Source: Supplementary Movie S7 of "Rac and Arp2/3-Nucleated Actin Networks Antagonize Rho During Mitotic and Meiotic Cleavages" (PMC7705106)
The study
The authors change the activity of the small GTPase Rac and of the Arp2/3 complex, which nucleates branched actin, in dividing sea urchin embryos and in maturing sea star oocytes, and film actin, active Rho, Arp2/3 and microtubules to test what these proteins do in cell division.

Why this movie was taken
It is part of the baseline description of first polar body formation (meiosis I) in oocytes of the bat star Patiria miniata; no inhibitor or Rac mutant is mentioned for it. The oocyte was injected with ArpC1-GFP (white; a subunit of the Arp2/3 complex) and mCherry-EMTB (red; binds microtubules). Oocytes were matured with the hormone 1-methyladenine and imaged at 14°C by spinning disk confocal. Each frame shows a 20 µm slab through the middle of the cell (0.5 µm steps). One panel; stated interval 30 s; no clock or scale bar is visible in the two frames seen. The file has 15 frames; whether any time points were left out is not known.

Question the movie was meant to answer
Where is the Arp2/3 complex in the oocyte during first polar body formation, relative to the microtubules, and does its distribution change over time?

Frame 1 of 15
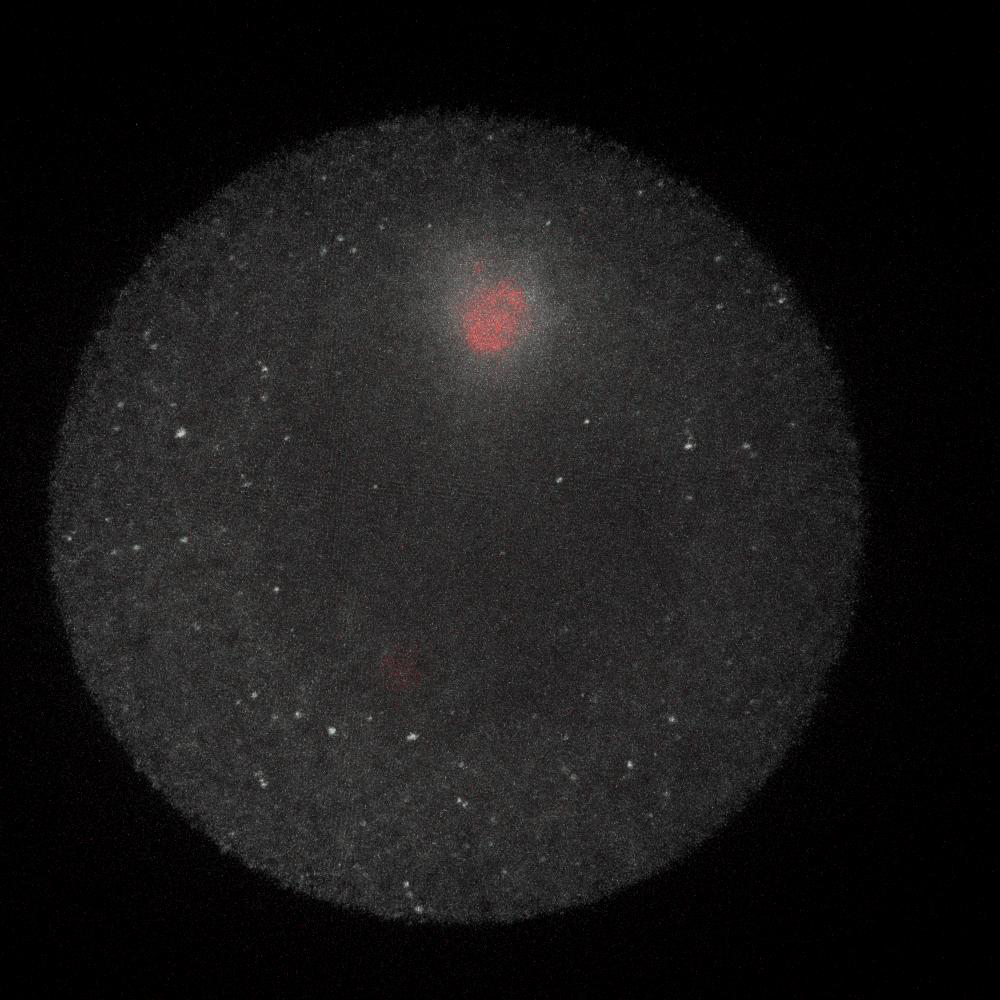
This bat star oocyte has resumed meiosis I in response to 1-methyladenine and holds a compact microtubule mass, probably the first spindle, near its animal cortex. In sea star oocytes, the large nucleus breaks down, a small spindle forms near the animal pole and attaches end-on to the cortex, and an extremely unequal cytokinesis pinches off one chromosome set in a tiny polar body. The spindle guides a Rho-driven contractile ring around a small cap of cortex, and Arp2/3, usually downstream of Rac, could make that cap mechanically different from the ring. One caution affects every reading: the identical recording is also deposited as the study's active-Rho movie (S6), so the signal called ArpC1 here may really be the Rho reporter rGBD.

EMTB also marks a small separate focus on the cortical side, perhaps an astral centre; no clear bipolar spindle is resolved. A slightly brighter outer zone around a darker centre suggests the slab cuts the oocyte off its equator and shows curved cortex obliquely, so the spindle's distance from the visible edge is not its depth. ArpC1 forms a diffuse halo around the microtubules, possibly former nuclear contents holding soluble protein. Scattered puncta may be endocytic. No cortical ArpC1 cap or polar body bulge is seen, and a faint EMTB patch in the opposite half remains unexplained.

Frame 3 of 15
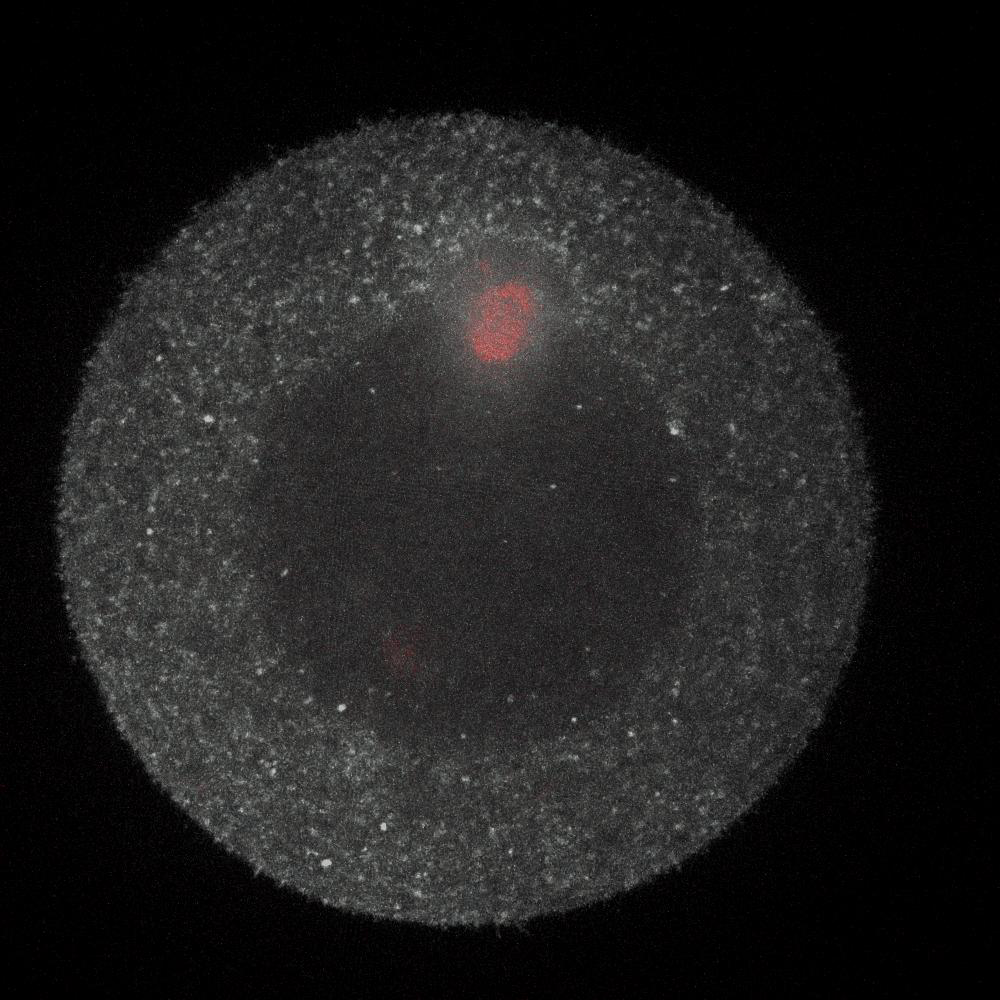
The oocyte is switching on a response across its whole visible cortex. ArpC1 puncta and short clusters appear faintly, then brighten the cortex by about a third within a minute, at similar times close to the spindle and far from it, while the deep cytoplasm in the centre stays unchanged. At this sampling the rise looks synchronous rather than a front spreading from one place. The zone's inner border probably marks where the curved cortex leaves the slab. The halo around the spindle dims only slightly and the slab's total signal rises, so the halo may supply some of this protein but not visibly all of it. The puncta could be branched actin patches, or foci of active Rho if the signal is rGBD; actin itself is not imaged.

The EMTB mass lengthens by about a tenth along the axis toward the animal side, and puncta crowd around the spindle region but not inside it. In sea star oocytes, cortical RhoA is released from inhibition as Cdk1 activity falls at the end of metaphase I (PMC5636809), so this may signal approaching anaphase. Chromosome separation is not visible, and neither an ArpC1 cap nor a polar body bulge has formed.

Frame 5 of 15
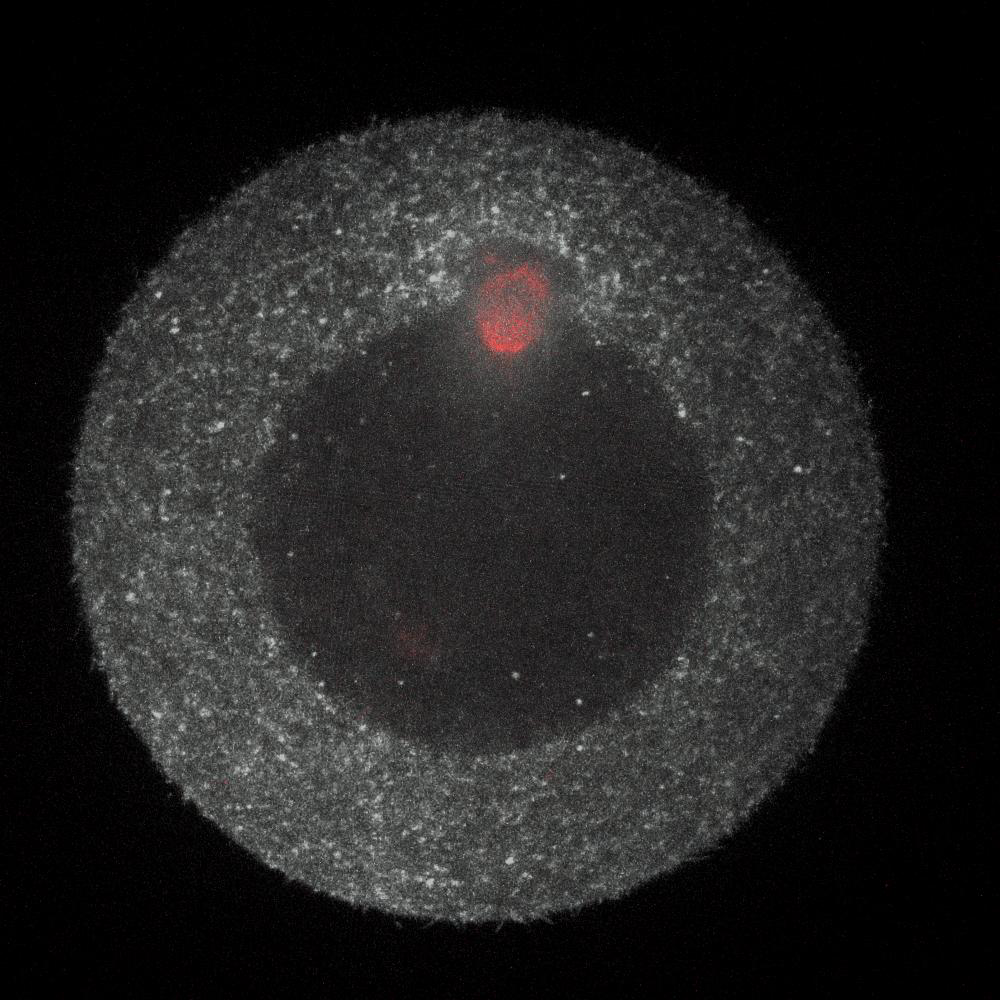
The oocyte's cortical response reaches its plateau and is strongest around the spindle. ArpC1 puncta and short clusters become denser over the whole visible cortex, mostly in the first 30 seconds, after which the general level barely changes. The brightest group forms an arch over the spindle's cortical end and along its flanks, leaving a narrow puncta-poor zone next to the microtubules. The diffuse halo falls a little further and then levels off, so continued recruitment from that pool is not evident. The cortex outside the spindle region shows no convergence yet, so this phase is recruitment or activation rather than a visible contraction.

The EMTB mass lengthens further, mainly toward the animal side; its cortical half looks looser and its deep end brighter. This could be spindle reorganisation approaching anaphase, or a tilt within the projected slab; chromosomes are unlabelled. If the signal is ArpC1, branched actin in the arch might help position or confine the spindle; if it is rGBD, the arch would be an early Rho zone around a spared cap. Both are guesses. No polar body bulge is visible.

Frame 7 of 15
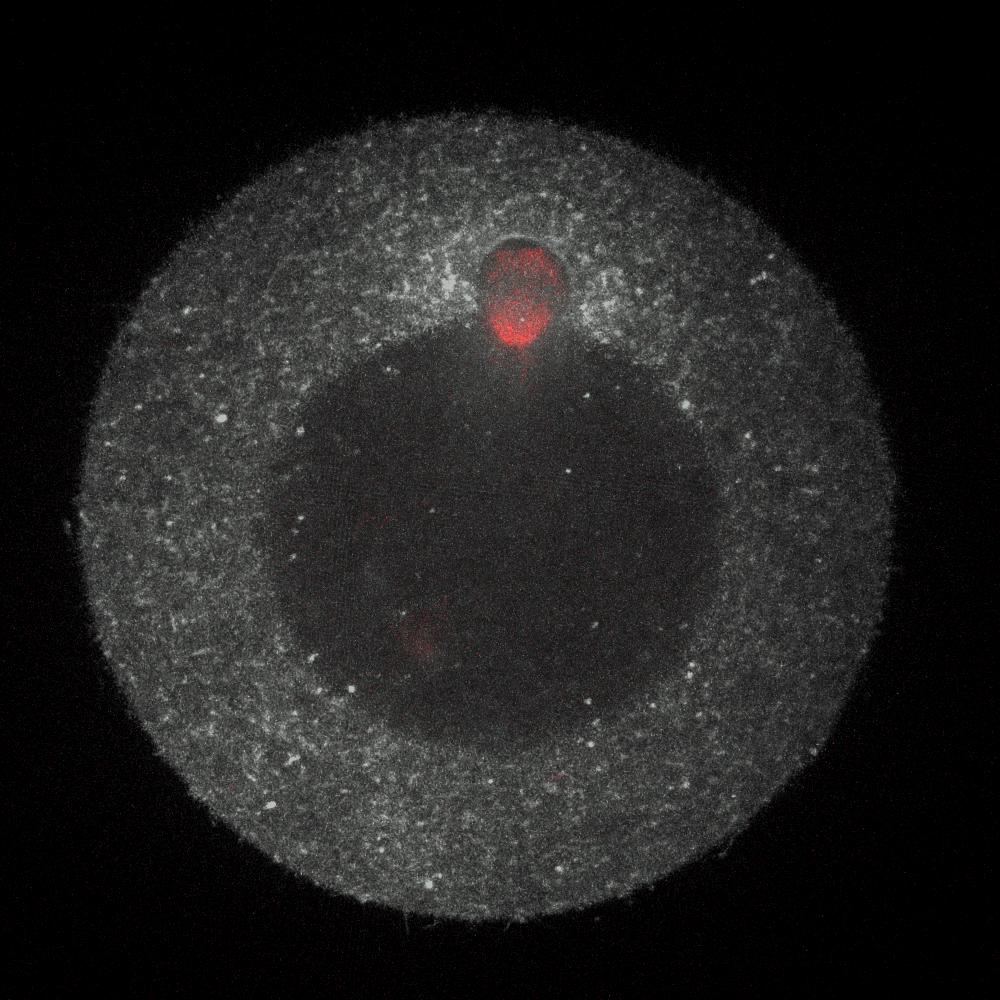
The oocyte is probably starting to push out its first polar body. The spindle's outer half comes to lie inside a rounded dome whose outline is faint at first and sharp by the end of the interval. ArpC1 puncta are largely absent from the dome but crowd its flanks, with a thin arc along its outer edge. That pattern would suit the labelled protein being kept off the cap and concentrated around its base. If it is Arp2/3, branched actin would border the cap; if it is the Rho reporter, this would be the young contractile ring. The dome could still be an exclusion zone around the spindle.

EMTB separates into a dim patch against the dome's outer edge and a dense mass at the deep end, with faint strands trailing inward. This fits half-spindles moving apart in anaphase, though chromosomes are unseen.

Over the rest of the cortex the signal has passed its peak and dims by roughly a tenth while the flanks of the dome brighten, so the cortex-wide response is already giving way to a local one.

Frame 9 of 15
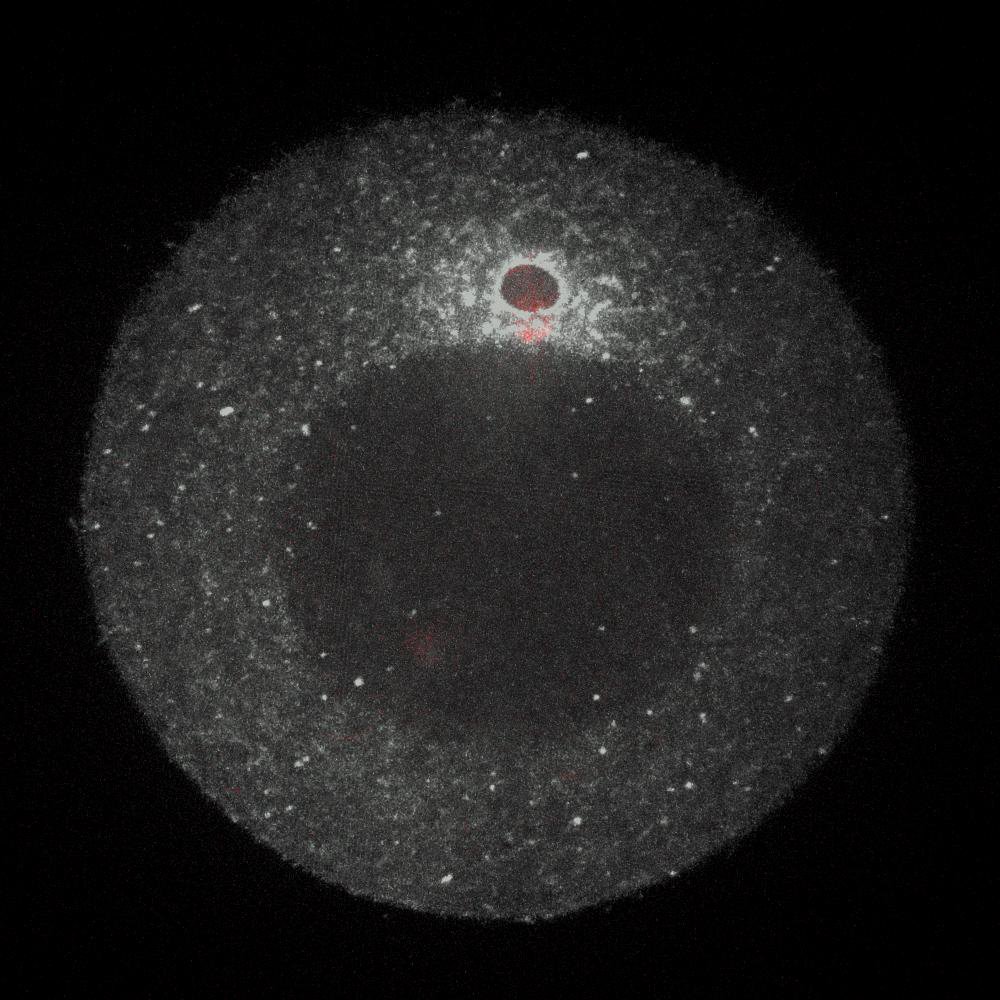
The oocyte is probably constricting the cortex around the spindle's outer half, with ArpC1 gathering at the rim of a narrowing opening. ArpC1 first thickens along the dome's edge as a notch appears between the dome and the deep microtubule mass. Thirty seconds later a bright collar surrounds a smaller oval, and a band of ArpC1 crosses between the oval and the deeper microtubules. EMTB fills part of the oval and lies on its deep side, with a trace beyond the collar on the animal side, so the oval is more likely the neck seen obliquely than the cap itself. In the study's actin movie (S5), a bright ring likewise encloses spindle microtubules while the polar body lies beyond it.

EMTB loses most of its signal, including inside the uncovered oval, consistent with anaphase microtubules disassembling or leaving the slab; complete separation is not shown.

ArpC1 dims over the distant cortex first, while the cortex next to the collar begins to move toward it by a few percent in 30 seconds. Local recruitment and contraction may therefore both build the collar. Whether it is branched actin beside the ring or the Rho zone itself depends on which reporter this is.

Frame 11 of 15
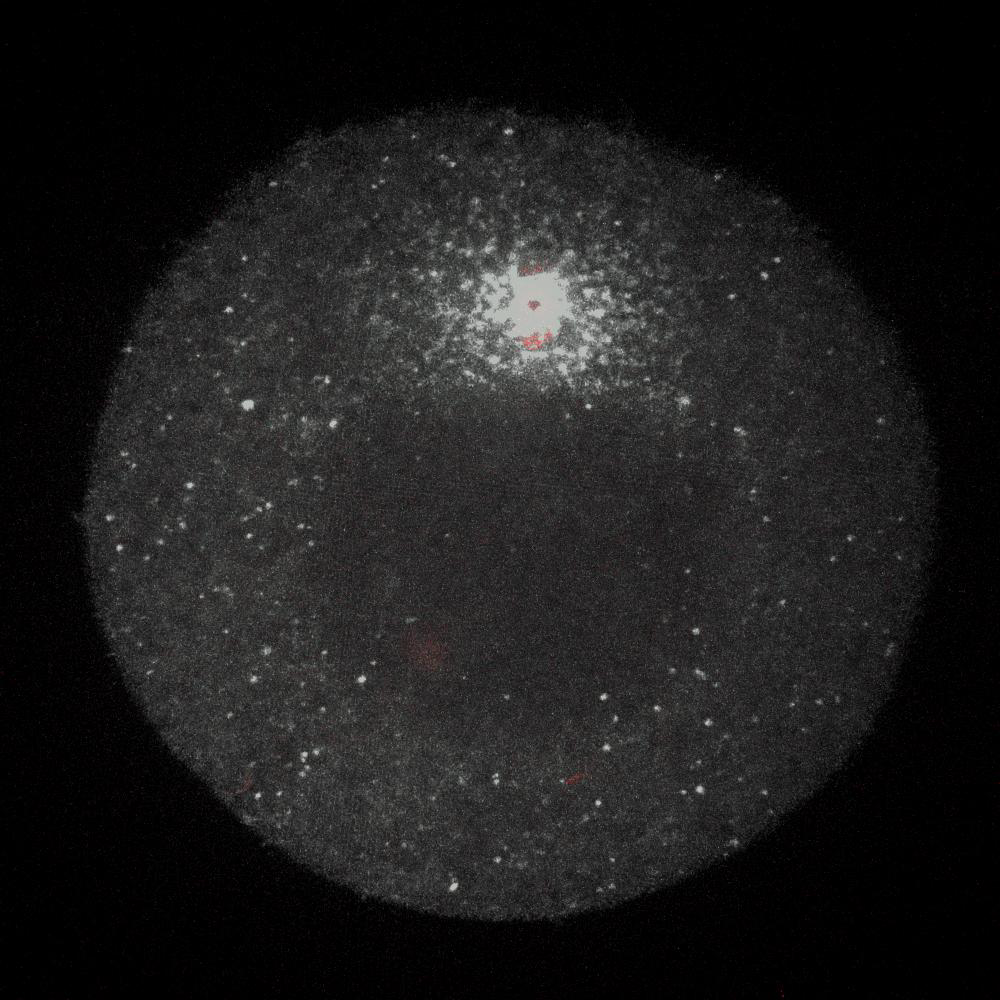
The oocyte is probably closing the neck that separates the polar body. The ArpC1-poor opening narrows from all sides to less than half its width every 30 seconds, until only a pinpoint remains. EMTB stays within the opening, with small EMTB patches on the animal and deep sides of the collar, the layout expected for two half-spindles joined by midzone microtubules passing through a neck. Filling of a previously clear cap is less likely, although the saturated ArpC1 signal hides the ring and membrane.

The surrounding cortex now converges on the neck: ArpC1 clusters near it move together by about 5–10% of their spacing each 30 seconds, whereas cortex on the far side does not consistently do so. The clusters also become coarser while the general cortical signal keeps fading. The collar therefore gains at least partly because contracting cortex carries labelled material inward, and new local recruitment may add to it. Such flow fits actomyosin contraction around the neck, though myosin is not imaged and the signal alone cannot say whether Arp2/3 or active Rho is being concentrated. Complete separation is not resolved.

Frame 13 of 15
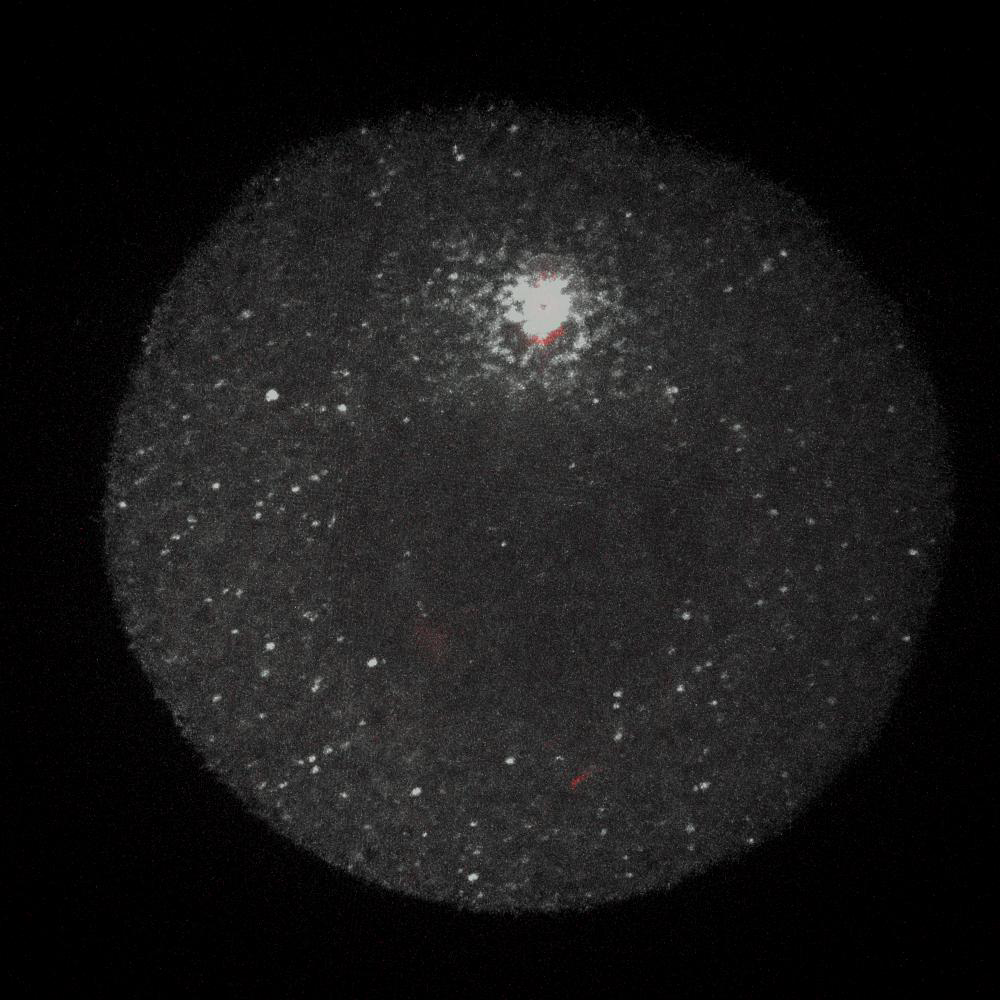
The oocyte has nearly closed the neck of its polar body, and the inward pull on the surrounding cortex is ending. In the first 30 seconds ArpC1 clusters still converge on the neck by about 10%; in the next 30 seconds they do so by only 3–4%, while the ArpC1-poor opening, now a pinpoint, hardly changes. The speck of EMTB left in it may be compacted midzone microtubules forming a midbody-like bridge, so final separation is not shown.

On the animal side, a faint rounded outline encloses weak EMTB and little ArpC1, and is probably the polar body itself. This supports the opening being the neck. On the oocyte side, EMTB forms a crescent against the ArpC1 mass, perhaps the retained half-spindle reorganising for meiosis II.

The surrounding ArpC1 clusters thin from the outside in, and the saturated core itself shrinks by about a third. Because clusters disappear even as convergence slows, the labelled protein is probably leaving the cortex as well as being drawn inward: disassembly of branched actin if it is Arp2/3, or a waning Rho zone if it is rGBD.

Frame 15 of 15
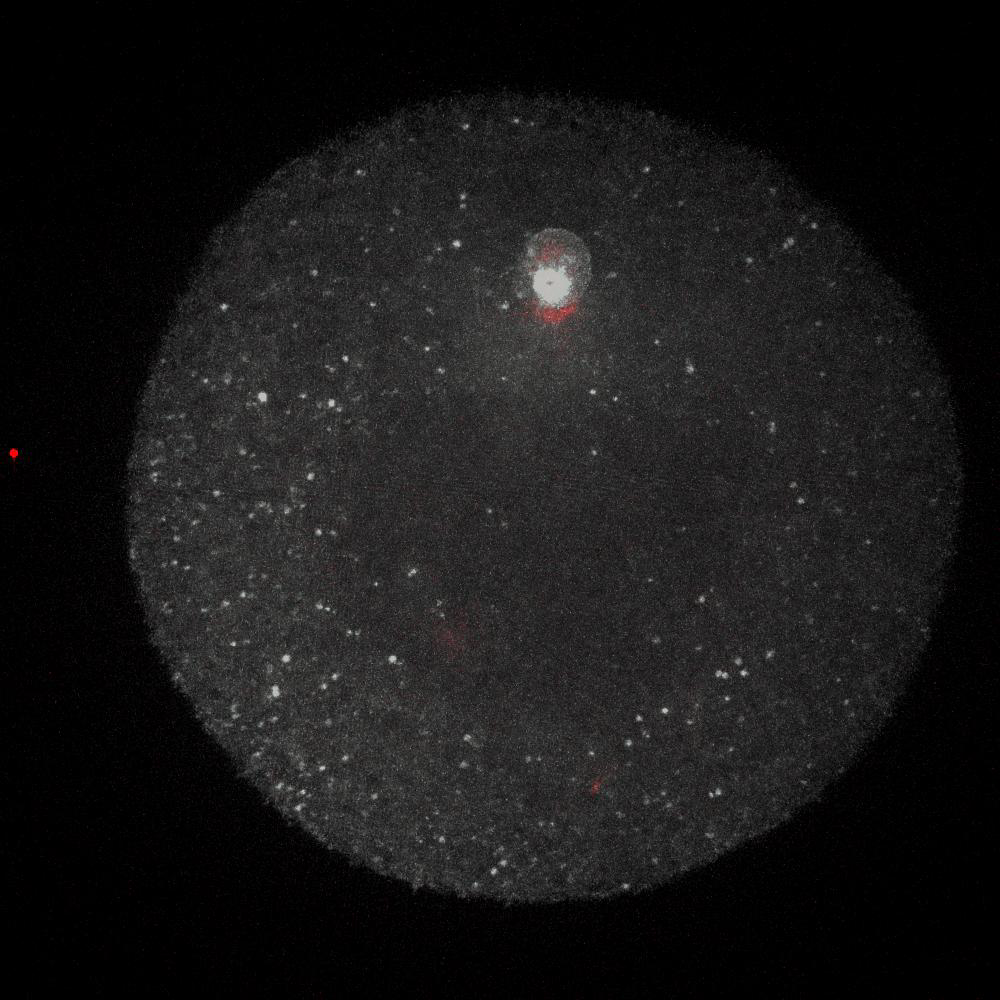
The oocyte has formed a distinct first polar body and is shutting down most of the ArpC1 response around it. Clusters near the site disappear mainly in the first 30 seconds, lingering longest on one flank, and are nearly gone by the end. Convergence toward the neck has stopped, so they fade in place, while distant puncta persist; that favours local loss of the labelled protein over further inward flow or general bleaching. Falling Rac activity and branched actin disassembly could explain it, or falling Rho activity if the signal is rGBD.

The remaining ArpC1 shrinks into a compact, saturated plug around a pinpoint opening, probably the closed neck and its midbody-like bridge. The polar body shows as a round outline with faint ArpC1 and weak EMTB, and the plug overlaps its base in projection, so a junction location fits best.

EMTB brightens again as a crescent on the oocyte side, roughly doubling, and also within the polar body. Part of this is the covering ArpC1 signal clearing, but regrowth of microtubules from the retained half-spindle, ahead of meiosis II, would fit. Abscission is not resolved.

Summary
This oocyte completes most of a highly unequal meiosis I division while the labelled protein appears across the cortex, then narrows to the division site. At 0 min, the signal labelled ArpC1 forms a halo around the EMTB-marked spindle. By 1–2 min, puncta brighten the whole visible cortex, seen obliquely, nearly in step, and crowd around a cleared spindle region while the halo dims. Near 3 min a sharp dome appears and EMTB splits into an outer patch and a dense deep mass. By 4 min a bright collar surrounds an oval opening, probably the polar body neck. The opening closes to a pinpoint by 5 min as surrounding cortex converges on it by 5–10% per 30 seconds, and the distant signal falls. Convergence stops at about 6 min. By 7 min, a rounded polar body is visible, a compact plug remains at its junction, and EMTB brightens again as a crescent on the oocyte side. Abscission is not shown. The same recording is deposited both as the ArpC1 movie (S7) and as the active-Rho movie (S6), so the reporter is uncertain.

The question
The movie answers this for the labelled signal, but not securely for Arp2/3. The signal starts as a halo around the microtubules (frame 1), becomes cortex-wide while sparing the spindle region (frames 3–5), borders the dome (frame 7), forms a collar around a microtubule-containing opening (frame 9), closes (frame 11) and persists at the junction after surrounding clusters disappear (frames 13–15). It and dense microtubules occupy largely complementary regions. However, halo loss, a transient cortical rise and narrowing to the polar body neck are also what active Rho does in the study's wild-type Rac oocyte (S10), and transient cortical RhoA accompanies the surface contraction wave in starfish oocytes (PMC5636809). The recording may well be the Rho one filed twice; no separate ArpC1 movie is available to decide. Projection and saturation also hide the exact compartment, and position would not prove active nucleation or a need for Arp2/3.

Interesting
First, the cortical rise precedes visible constriction, then subsides far from the spindle first. A fall in Cdk1 could release the cortex everywhere, with retention near the spindle. I am confident in the pattern, not the cause or the reporter. Imaging ArpC1 and rGBD in different colours in one oocyte, then delaying cyclin destruction, would test both.

Second, a puncta-poor zone surrounds the spindle by frame 5, before clear constriction. The spindle or chromosomes might keep the protein off the future cap, or simply occupy space beneath it. My confidence in a signal is low to moderate. Displacing the spindle, or acutely depolymerising its microtubules, with full three-dimensional imaging would distinguish these.

Third, cortex converges on the neck only while it closes, and the junctional plug then outlasts the clusters around it. Contraction probably concentrates material at the neck; the plug might stabilise it or await removal before abscission. I am confident in the flow and the persistence, not in function. Unsaturated imaging with membrane and myosin markers, and late inhibition of Arp2/3 or Rho, would help.

